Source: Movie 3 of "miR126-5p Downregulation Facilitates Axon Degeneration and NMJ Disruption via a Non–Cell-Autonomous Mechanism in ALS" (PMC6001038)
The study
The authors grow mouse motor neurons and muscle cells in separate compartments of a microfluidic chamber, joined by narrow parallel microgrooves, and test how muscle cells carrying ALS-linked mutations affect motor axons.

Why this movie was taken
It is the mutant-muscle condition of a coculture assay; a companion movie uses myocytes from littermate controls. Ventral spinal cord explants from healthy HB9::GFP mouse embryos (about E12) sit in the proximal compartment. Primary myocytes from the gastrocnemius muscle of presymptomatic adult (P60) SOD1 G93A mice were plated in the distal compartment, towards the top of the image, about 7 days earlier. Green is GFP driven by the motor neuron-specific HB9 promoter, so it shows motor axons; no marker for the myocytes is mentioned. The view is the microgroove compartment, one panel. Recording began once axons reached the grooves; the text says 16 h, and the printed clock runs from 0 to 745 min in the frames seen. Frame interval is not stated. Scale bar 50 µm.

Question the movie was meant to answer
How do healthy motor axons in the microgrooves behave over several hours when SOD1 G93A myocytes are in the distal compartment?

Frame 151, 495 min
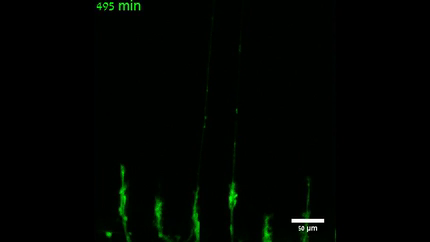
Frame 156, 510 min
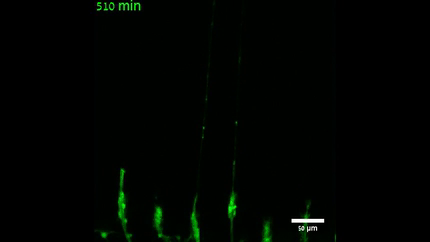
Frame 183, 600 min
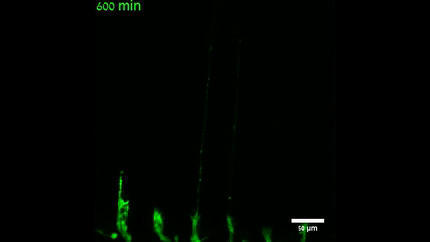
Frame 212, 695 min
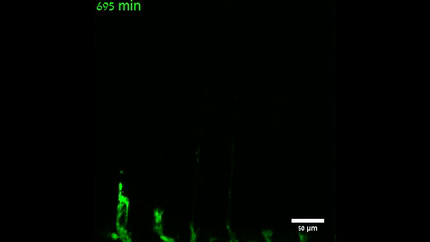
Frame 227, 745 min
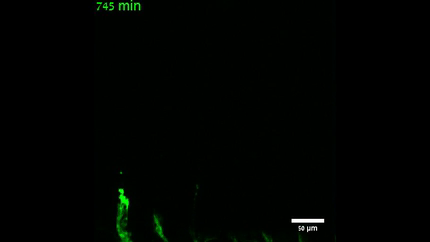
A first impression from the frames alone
Leaders are reeled in almost as whole shafts, so the pull may come from the explant side. Seen: widely spaced marks on each leader move toward the explant largely keeping their spacing (about 70-85 µm in groove 3 and 104-114 µm in groove 4 from 510 to 600 min), while the dense fronts retreat much less and get fainter instead of accumulating shaft; entrance bundles later recede too. Inference: a tip that simply collapses and is absorbed locally should not move the shaft behind it. Nearly rigid translation means distal adhesions have let go and length is being taken up out of view. Candidates are actomyosin contraction along the whole axon, dynein-driven microtubule sliding, or contraction of the explant itself. The last would be a quite different cause from a muscle signal at growth cones.

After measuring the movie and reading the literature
A retreating motor axon slides back like cable
When motor axons pull back in this movie, marks along two long thin axons slide toward the explant, in one of them almost as a single cable about 200 µm long, but the movie cannot show what pulls, and the two axons do not keep time with each other.

What pulls the axons is untested here: no cut, photomark, inhibitor or view of the explant exists. What can be tested is how the shafts move.

Seen in 2 of 2 long leaders, in one chamber: marks well behind the tip travel toward the explant at about 0.8–1.4 µm/min. Shafts in the littermate-muscle movie are still (2 of 2). So this is hauling of shaft, not only collapse of a tip. Drift does not explain it, since groove 1 landmarks stay put.

Seen in 1 of 2: near-rigid motion. In groove 3 the outer marks stayed 194–206 µm apart while moving 69–86 µm, and 4 of 4 marks accelerated within 610–617 min. The farthest mark lagged first, stretching its segment from 32 to about 50 µm, as if the tip were held and then released; the release is inferred. The front retreated about 17 µm in 135 min, so length went in at or beyond the entrance.

Measurements against this reading: groove 4 spacing varied, and at 660–700 min its distal part moved at 3.2 µm/min against 1.1 in the middle. In groove 3, mid and proximal windows correlate at 0.82 over 470–655 min but 0.13 over 470–605 min, and 0.75–0.76 only if the first 20–25 min are left out. The synchrony therefore rests on the acceleration, plus a pause seen in marks B–D only. The observation that fronts fade rather than fill cannot be judged.

Is it the explant? At 610–655 min groove 3 ran at about 2.5 µm/min and groove 4 at 0.8–0.9, and one entrance landmark moved toward muscle while its neighbour groove retreated. That speaks against a common pull. But the negative cross-groove correlation depends on that one event; in the slow phase there is none either way, and all grooves begin retreating within about an hour. I put axon-level tension at 60% and explant movement as main driver at 20%.

The paper reports retraction and crossing rates, not shaft motion. The nearest paper opened shows nocodazole pulling back the distal 75 µm of sensory axons, with material beyond 100 µm still. What is left as new is a longer coherent span in one undrugged motor axon. The contrast with in-place fragmentation under Sema3A is a lead only.

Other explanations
1. Explant contraction or withdrawal, about 20% as main driver. For: retreat begins in all six grooves between about 360 and 410 min; entrance material later descends in several grooves; no slow-phase test excludes it. Against: groove 3 alone sped up at 610 min; groove 4 entrance landmark moved toward muscle at about 390–440 min while groove 5 retreated; groove 1 network and debris nearly fixed at 560–750 min. Slow common withdrawal plus axon-specific release fits too.
2. Contraction spread along the shaft, about 10%: not seen in groove 3, where spacing held; in groove 4 the distal part moved faster than the middle at 660–700 min, which would fit local shortening or separate axons sharing the groove.
3. Tip collapse with local absorption only, under 5%: shaft far behind the tip moves.
4. Cargo on a still shaft, under 5%: speeds near 1 µm/min, common acceleration, tip arrives too.
5. Drift or display artefact, under 2%: groove 1 landmarks stay put.
The trigger (mutant muscle, phototoxicity, medium change) is undetermined; the control is one chamber.

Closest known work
Nearest opened: PMC5544698 (passages). Chick sensory axons in nocodazole retract in bulk at -27 µm/h; docked mitochondria in the distal 75 µm move back, those beyond 100 µm are stationary. Same: material behind the tip moves back. Left as new: in one drug-free, confined mouse motor axon, coherent motion spans about 200 µm without decaying toward the entrance.
PMC6275320 (review, passages): retraction when axon contractility exceeds growth-cone force; fluid-like retraction after adhesion loss; Sema3A raises axonal myosin IIA. Largely predicts this.
PMC10999686 (passages): axon tracts contract and pull aggregates over days; opposite partner moves.
PMC2217550 (passages): Sema3A-induced DRG axon retraction; length only.
PMC5478281, PMC3823856: openings only; axon tension and zippering, forward bulk translocation.

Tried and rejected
Seeds for mark tracking were read by hand. Phase-correlation drift estimates were unstable because shapes change; landmark kymographs used instead. First front detector used wrong columns, redone with some outliers; its 0.26 µm/min fit is dropped. An early claim of whole-shaft slow-phase synchrony failed when the time range changed, as did an early claim of rigidity in groove 4. Groove 6's thin leader gave no reliable internal marks. Fluorescence accounting cannot test storage in fronts.

